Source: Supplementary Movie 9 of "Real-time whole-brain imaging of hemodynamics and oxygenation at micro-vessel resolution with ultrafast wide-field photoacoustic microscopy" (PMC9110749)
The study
The authors build a fast, label-free photoacoustic microscope that images blood vessels and haemoglobin oxygen saturation (sO2) over the whole mouse cortex, and test it under low inspired oxygen, a vasodilator drug and ischaemic stroke.

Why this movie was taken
It belongs to the stroke experiment. An anaesthetised adult C57BL/6 mouse with a cranial window had its left carotid artery permanently tied and its right one clamped for 9 min, then released. The movie covers one spreading depolarization (SD) wave, an intense depolarization of neurons and glia. Single panel: whole-cortex vessel map coloured by sO2, from 532 and 558 nm excitation. No colour bar is shown; red is presumably higher and blue lower sO2. Yellow overlay marks change in sO2. The printed clock runs from 01:06 to 02:09 (min:sec); its zero point is not stated. Scale bar 1 mm.

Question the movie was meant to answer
Does blood oxygenation in cortical vessels change during an SD wave, and if so where and when?

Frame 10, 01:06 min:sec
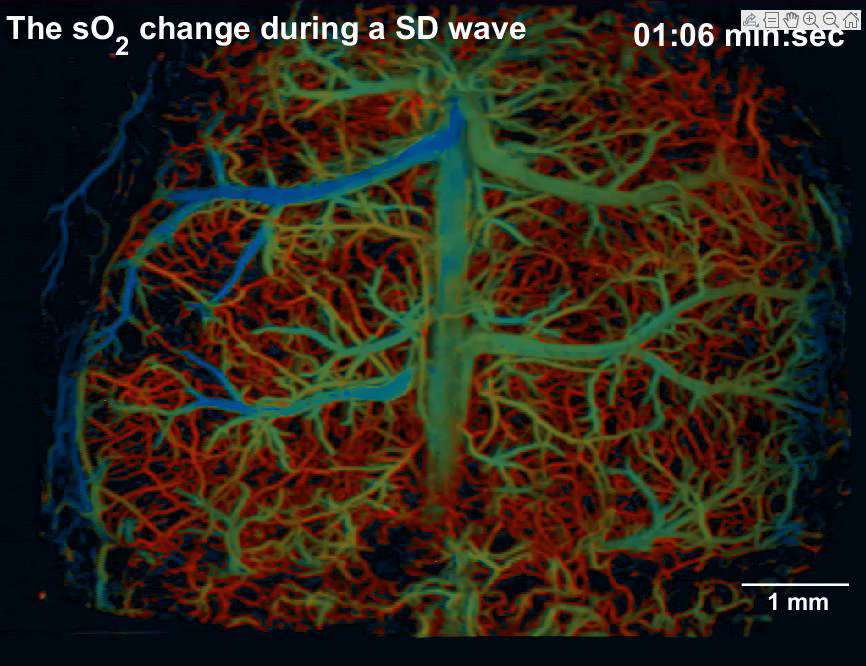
The mouse cortex lives on oxygen delivered minute by minute: carotid-fed arteries supply pial arterioles, these dive into the capillary bed, and veins gather the spent blood into the superior sagittal sinus along the midline. Haemoglobin itself provides the contrast, so each vessel's sO2 reflects the balance between flow and what neurons and glia extract. The experiment asks what a spreading depolarization does to that balance. As ion gradients collapse, pumps need extra ATP to restore them; in other work, flow rises after SD in healthy tissue, but in ischaemic tissue an early constriction can dominate just as demand rises (PMC9259535).

At this moment no change overlay is visible, so the map serves as the starting state. Oxygenation is already uneven. The fine vessel mesh reads as well oxygenated, although estimates in such small vessels may be biased, while draining veins and the sinus carry lower sO2, as expected after extraction. Several large veins in one hemisphere are markedly more desaturated than their counterparts across the midline. This is the hemisphere whose veins lose sO2 in the study's stroke movie of the same cortex when the left carotid is tied, so slower flow on the tied side, giving cells longer to extract oxygen, is the likely cause. The right clamp is probably already off, because the study's movie of this cortex's five SD waves times them all at more than 6 min after its release. Vessels remain visible in both hemispheres, which shows they contain blood, not that it is flowing normally.

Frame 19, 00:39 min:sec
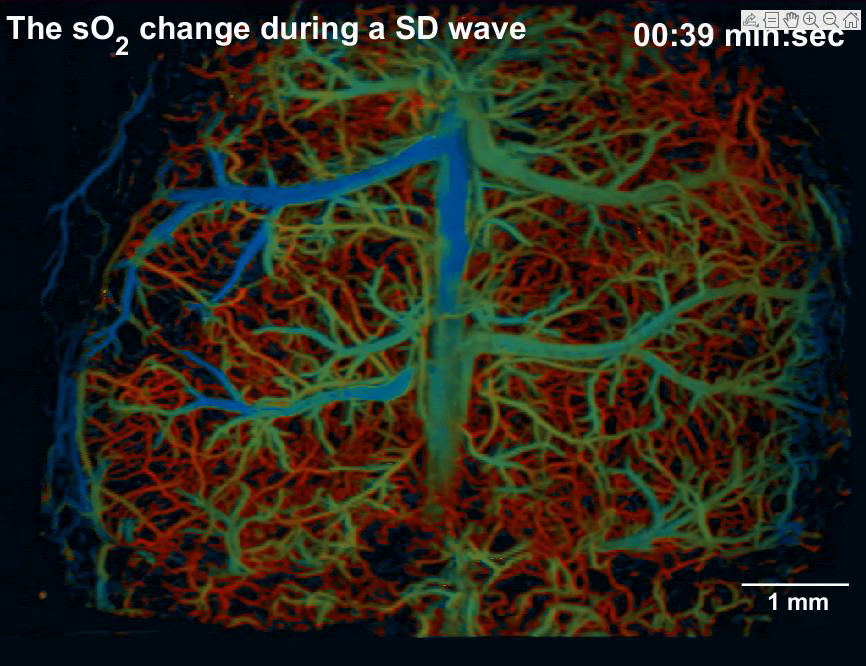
The superior sagittal sinus is carrying blood with progressively lower sO2, while the cortical bed it drains looks almost unchanged. The desaturation is strongest along the stretch next to where the already oxygen-poor vein of the more affected hemisphere joins. It deepens unevenly, and its farther stretch and the large veins across the midline change little. The sinus pools many tributaries, so poorly oxygenated blood probably makes up a growing share there, through greater extraction upstream or slower or redistributed flow. The joining vein may already sit near the bottom of the display scale, which would hide any further fall.

No change overlay or travelling front is visible, and the fine mesh keeps its pattern, so this is not evidence of SD. The printed clock counts down, probably toward a reference event, which would make this a pre-wave baseline that drifts rather than stays fixed. If the frames are instead in reverse time order, the sinus would be recovering.

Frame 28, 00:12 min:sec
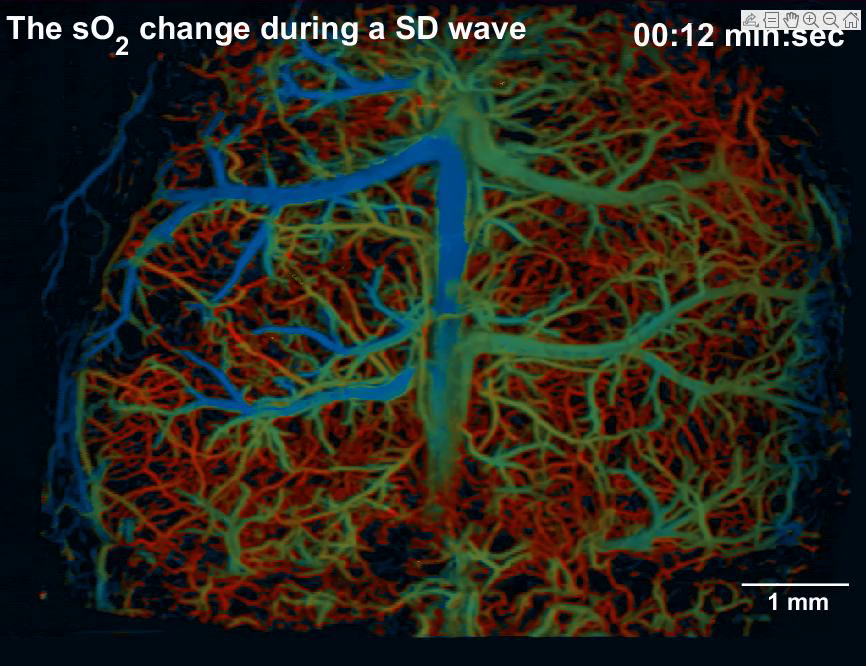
Oxygen supply is falling short of demand across more of the affected hemisphere. Desaturation now reaches a second set of veins: the vein entering the sinus's end beyond the large lateral vein, and the tributaries midway along the sinus, lose sO2 steadily over roughly 00:36 to 00:24, and low-sO2 blood fills more of the sinus. Matching veins across the midline hold nearly steady, which argues against a body-wide fall in arterial oxygen. Much of the fine mesh also keeps its pattern, so the veins are the clearer sign of the deficit.

These two drainage areas, over 2 mm apart, fall within seconds of each other. SD usually advances at a few millimetres per minute, so a shared drop in flow is more likely than a passing front, though veins blur where extraction occurs. Some small tributaries partly regain sO2 by 00:12, so the balance fluctuates. In other work, transient supply–demand mismatch triggers SD in the ischaemic penumbra (PMC9259535). The stated end at 02:09 supports a countdown through zero, making reversed playback unlikely.

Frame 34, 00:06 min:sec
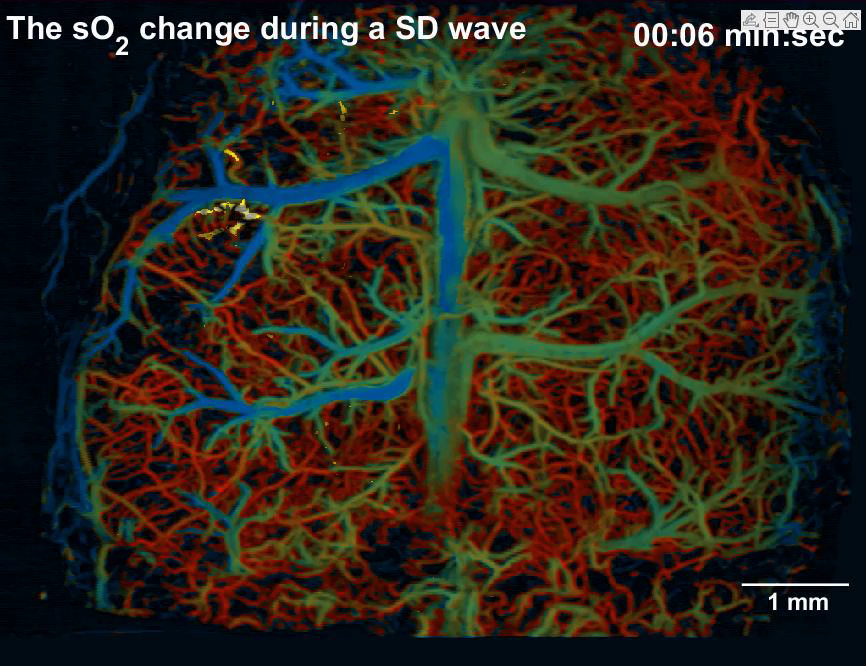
A focal failure of oxygen balance has begun in the affected hemisphere, in small vessels beside its large desaturated lateral vein, about 2 mm from the sinus. The clock passes zero, so this frame is 6 s after the reference event, confirming the countdown. The change overlay is a small cluster at +00:03; by +00:06 it fills a patch about 0.6 mm wide and marks a separate vessel across the vein. A few scattered specks elsewhere, the earliest from 6 s before zero, remain small.

This is the best candidate so far for the SD's starting site: probably poorly perfused cells there lost their ion gradients. The study's legend says the overlay marks local hypoxia accompanying vasoconstriction, so sO2 is falling here, and its vessel-signal movie of the same wave shows the 532 nm haemoglobin signal dropping in the same patch from +00:03. Constricting arterioles therefore probably cut supply while pump demand rises. Two time points cannot yet establish a travelling front.

Meanwhile, tributaries midway along the sinus and veins across the midline regain some sO2, while a small vein at the end of the affected hemisphere furthest from the patch loses some, so veins still fluctuate independently of the patch.

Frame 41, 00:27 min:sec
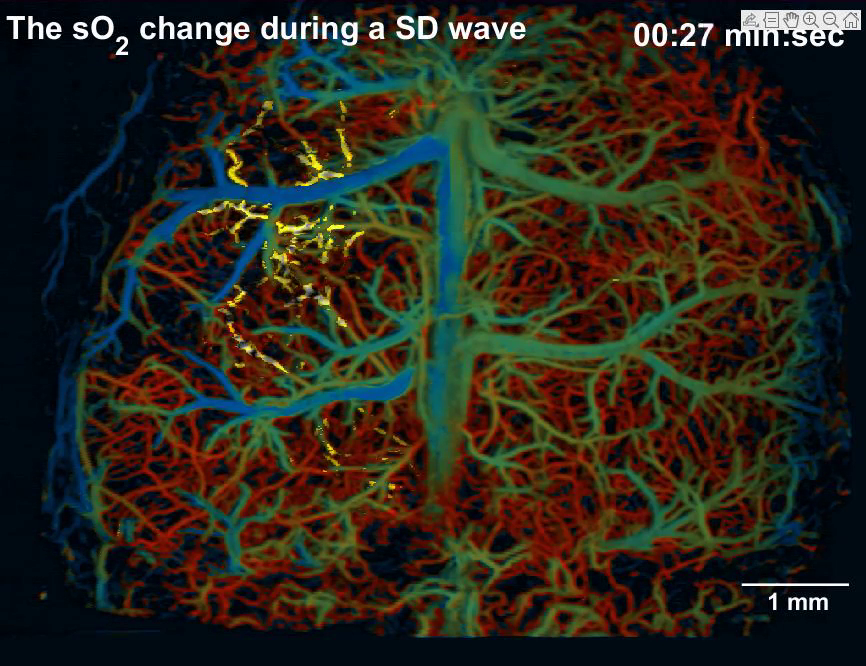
The disturbance is now behaving like a spreading depolarization, recruiting one neighbouring microvascular territory after another. From the starting patch, the local hypoxia advances about 1 to 1.4 mm in 21 s, toward the sinus and toward the hemisphere's next large vein. That is roughly 3–4 mm/min, the pace expected when depolarizing cells release potassium and glutamate that diffuse to their neighbours. Vessels on both sides of the lateral vein join in, as expected of a wave travelling through the tissue rather than along one drainage route.

The same vessels lose 532 nm signal in the study's companion movie, so constriction and low sO2 travel together. In other work, high extracellular potassium is the likely constrictor during SD in ischaemic tissue (PMC9259535). The first vessels remain marked behind the front, so the hypoxia outlasts its arrival, probably because constriction or pump demand persists. The large veins and sinus change little, and the opposite hemisphere shows no comparable spread.

Some specks that stayed small earlier now lie along marked vessels. Those beyond the second vein remain detached from the front, so they could be noise, a flow effect or a separate focus.

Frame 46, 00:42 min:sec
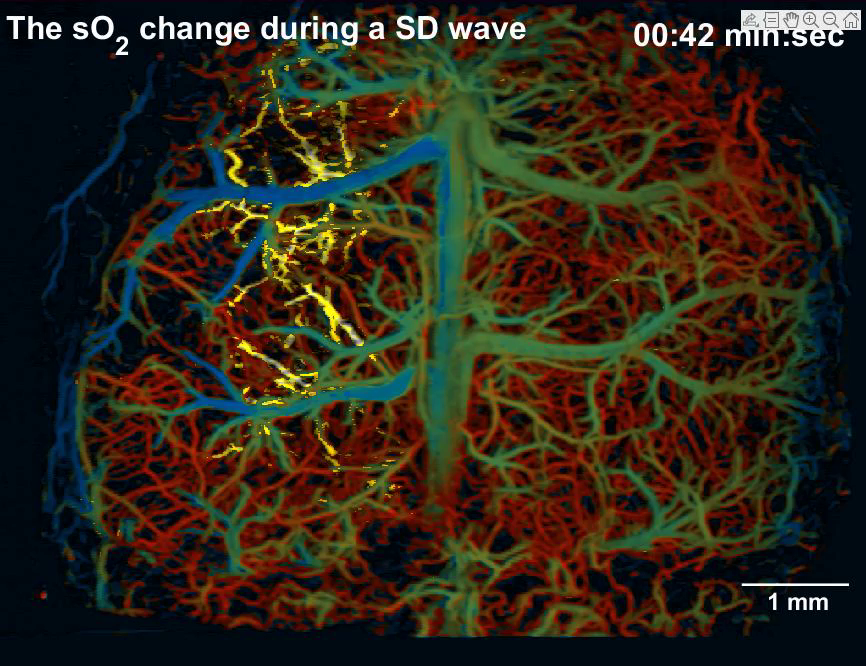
The depolarization is probably still passing from tissue to tissue, since local hypoxia now appears on both sides of the second large vein. The front advances roughly 0.5–0.8 mm in 15 s toward that vein and just beyond it, about 2–3 mm/min. It gains little toward the sinus, and the other hemisphere stays unrecruited. One longer vessel between the two veins fills in progressively, while the first vessels stay marked for over 30 s, so oxygen balance has not reset there. Across the first lateral vein, the marked territory also widens away from the origin, so the wave runs both ways.

The second vein, the vein entering the sinus beyond the first lateral vein, and the sinus partly regain sO2, while the first large lateral vein stays strongly desaturated, probably at the display's floor. Large veins across the midline regain sO2 over the same seconds, so a brain-wide rise in oxygen delivery, or measurement drift, is likelier than a response to the wave. The wave's hypoxia thus spreads while shared venous oxygen improves.

The detached marks beyond the second vein persist, making pure noise less likely, and the front is now approaching them.

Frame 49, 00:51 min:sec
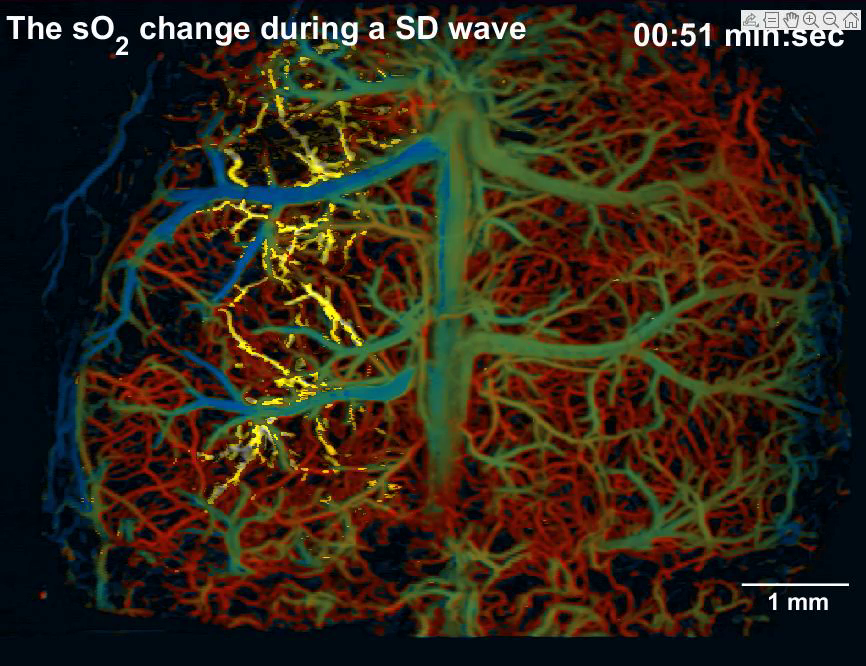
The depolarization has probably now crossed beneath the second large vein and is taking over tissue on its far side. Small vessels just beyond the vein change strongly by 00:45. Over the next 6 s the cluster intensifies and lengthens away from the origin, reaching almost 1 mm past the vein, at roughly the pace so far. It has absorbed the nearest marks, but the older marks on a short vessel nearer the midline, present since about 00:15, stay separate. Such vessels probably began constricting ahead of the tissue front.

Recruitment is not strictly sequential. Between the two veins, a gap in one long vessel fills by 00:48 although segments on both sides had already changed. Responses conducted along the vessel, uneven tissue supply or a display threshold could explain this.

Across the first lateral vein, the fine mesh has dimmed by about a fifth since onset, which the mesh across the midline does not do, so microvessels between the marked ones are probably also losing oxygen or blood. The first territory stays marked after more than 40 s. The sinus and veins in both hemispheres keep regaining sO2, so the wave's hypoxia remains local.

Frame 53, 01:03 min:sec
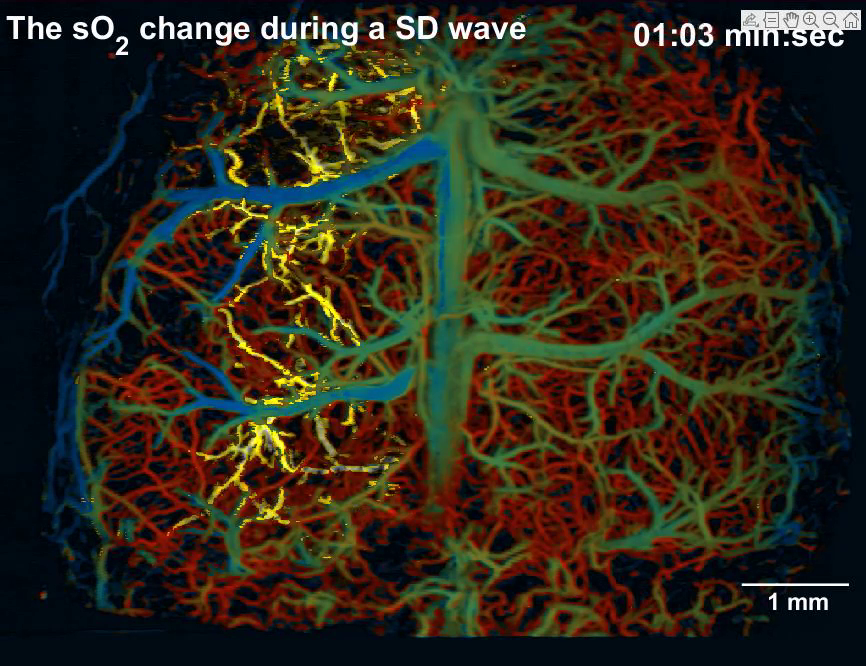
The depolarization probably keeps moving away from its origin beyond the second large vein, while vessels nearer the midline also join in. There the altered territory gains about 0.3–0.5 mm in 12 s, or 1.5–2.5 mm/min, ending with a new small-vessel patch by 01:03. This is at or a little below the earlier pace.

Between 00:54 and 00:57, a vessel running toward the midline becomes marked along 0.8 mm, too fast for potassium and glutamate diffusing from cell to cell. In the study's vessel-signal movie, most of this vessel is already a third dimmer at 00:54 and deeply reduced at 00:57. That is a rapid constriction along its length, probably conducted through its wall, rather than a slow drift crossing a display threshold. Marks scattered along it beforehand look like early changes in the same vessel.

Across the first lateral vein, hypoxia spreads further toward the sinus, reaching its widest extent there by about 01:00, but the opposite hemisphere shows no matching spread. Tissue further lateral stays largely unmarked. Most of the first vessels remain marked after a minute, with slight thinning. The shared venous rise has ended, and the sinus starts to lose sO2 again.

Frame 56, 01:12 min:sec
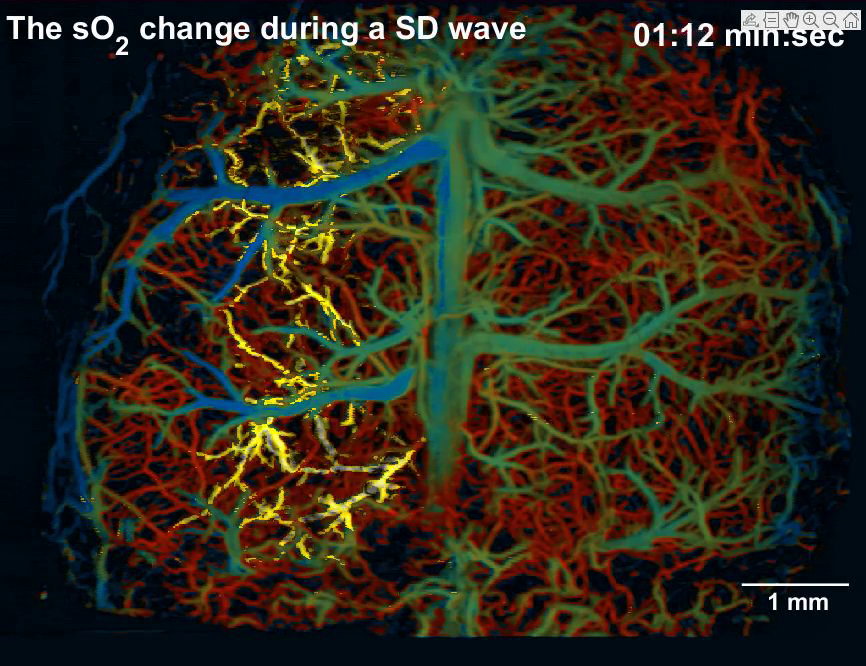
The local hypoxia now reaches deeper beyond the second large vein and close to the midline, with a whole branching vessel joining. Between 01:06 and 01:09 the overlay covers about 1.3 mm of it, side branches included. In the study's vessel-signal movie, its end away from the sinus had already dimmed to about half by 01:06, while its sinus end was nearly normal. The constriction therefore seems to run along the vessel toward the midline over some 6–9 s, still several times faster than SD travels. Conducted constriction along an arteriole's wall fits best; altered blood filling a vein would not explain the lost signal. This vessel's length cannot be read as the distance the tissue wave covered.

Nearby small vessels extend the altered territory by about 0.3 mm in 9 s, closer to SD pace, so the depolarization is probably still advancing there.

Across the first lateral vein, recently recruited vessels toward the sinus lose their marks, about a quarter of that territory's overlay by 01:12. This is probably the first recovery, in vessels that were affected only briefly. Most other territory remains altered, and the opposite hemisphere shows only scattered specks.

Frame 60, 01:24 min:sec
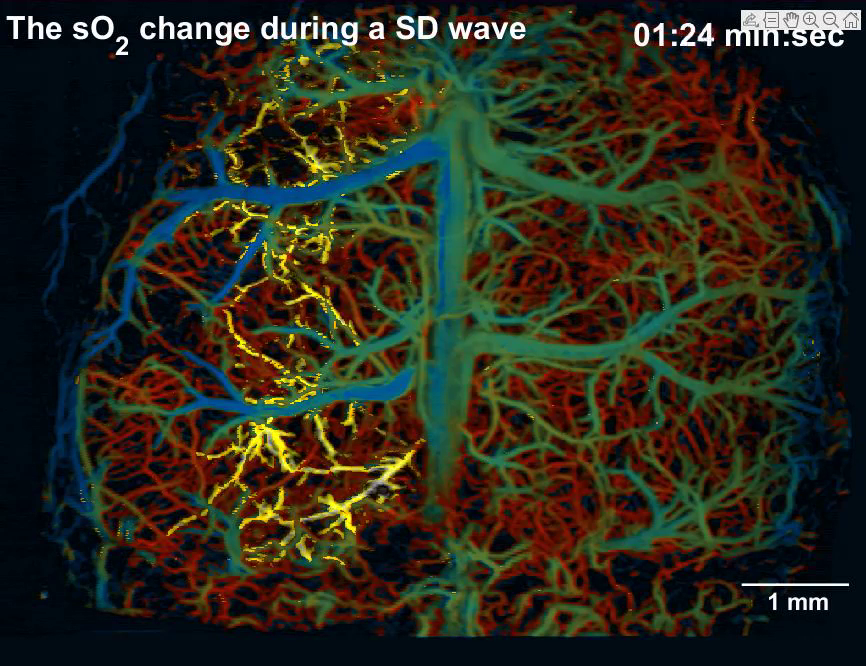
The depolarization's vascular footprint has nearly stopped expanding, and the territories recruited first are beginning to recover. Beyond the second large vein, its outer limit gains at most about 0.1 mm in 12 s, where the earlier pace predicts about 0.5 mm. Unmarked microvessels remain beyond it, so it has not simply run out of vessels to report. The wave may be stalling in tissue less prone to depolarize, perhaps better supplied, or advancing with changes below the display threshold.

Behind the edge, the starting patch has lost about a quarter of its peak overlay, and the tissue between the two large veins and across the first lateral vein about a third, so the earlier loss of marks near the sinus was part of a broader, gradual recovery. Constriction is probably relaxing there while it persists beyond the second vein.

In the branching vessel near the midline, the overlay shifts to its palest shade, which in the study's vessel-signal movie matches the deepest loss of signal, and partly reverts by 01:24. Its constriction thus deepens, then begins to ease. The large veins change little and the opposite hemisphere shows only specks.

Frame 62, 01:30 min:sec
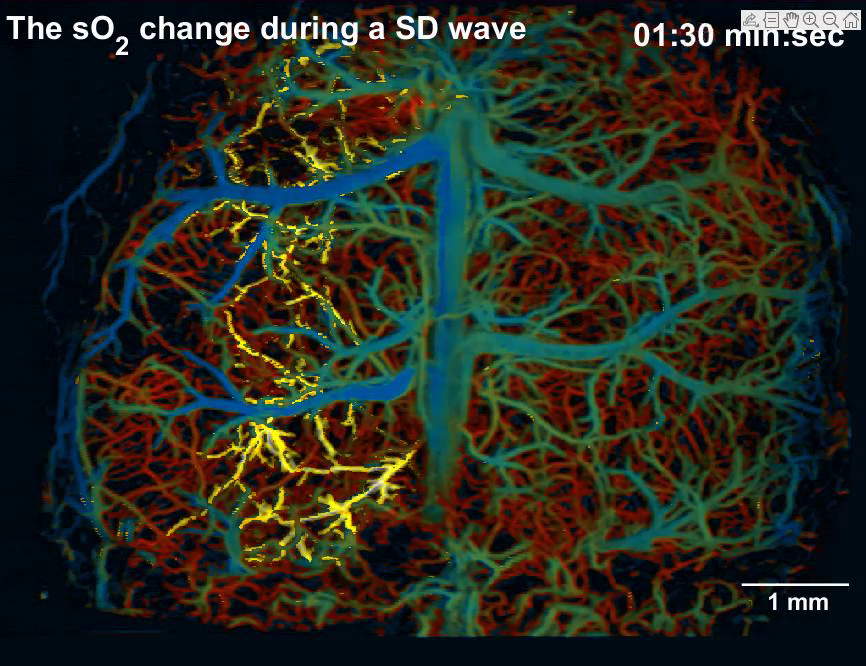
Venous blood loses oxygen in both hemispheres, while the depolarization's footprint gains no ground. Between 01:27 and 01:30 the sinus, the second large vein and the large veins of the opposite hemisphere all shift toward lower sO2 within about 3 s. A tissue wave moving at millimetres per minute could not do this, least of all across the midline. A body-wide cause is more likely, such as a dip in breathing, arterial oxygen or blood pressure, although a drift in the balance between the two excitation wavelengths would look similar. The drop is much smaller in vessels at the lateral side of the affected hemisphere than in comparable ones across the midline, so perfectly uniform drift fits less well; tissue behind the tied carotid may feel a systemic dip later or less.

The altered territory gains nothing clear in these 6 s, strengthening the case for a stalled or subthreshold front, while the earlier territories keep thinning slowly. Most of its first vessels remain marked at 90 s.

The opposite veins change visibly yet gain almost no overlay, so the overlay does not flag every sO2 change. It follows vessels that also constrict.

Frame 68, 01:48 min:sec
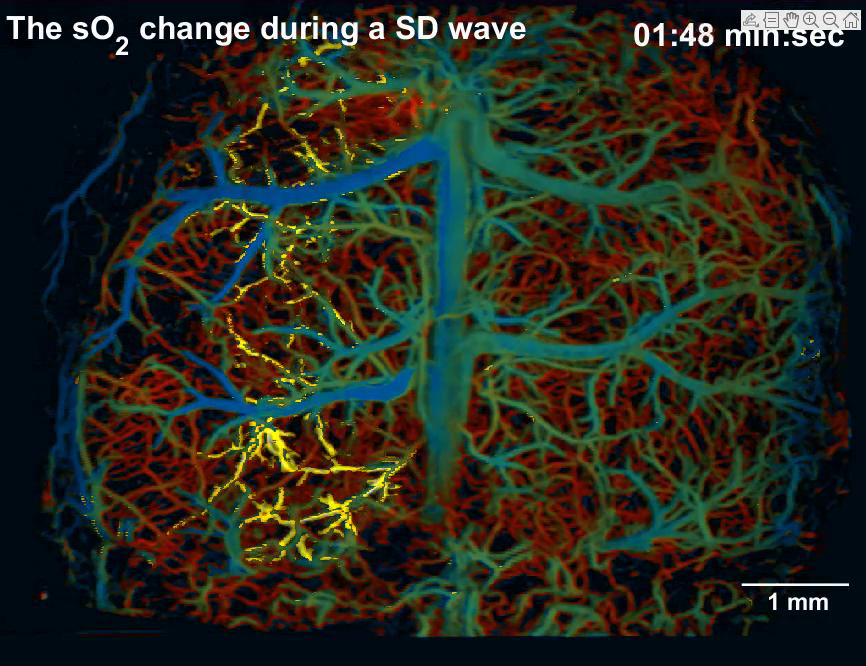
The depolarized territory's recovery of oxygen balance gathers pace, while the front makes no clear gain. About a third of the overlay disappears over these 18 s. Marks thin and break up across the starting patch and along the long vessel between the two large veins, letting the underlying vessel sO2 show through again. Vessels recruited later, beyond the second vein, keep the densest marks, so the fading roughly follows the order of recruitment. That would fit cells restoring their ion gradients and arteriolar constriction relaxing, a process already under way in the first territories before 01:24.

The branching vessel near the midline recovers too: its most intense shade fades and its sinus-side end fragments by 01:48, so part of this fast-joining vessel reverts sooner than its late recruitment would predict.

Recovery is incomplete, and fading marks show only a smaller change, not restored neuronal function. The sinus and affected veins stay desaturated. Across the midline, the large veins regain a little sO2, so the body-wide dip may be easing and could contribute to the fading.

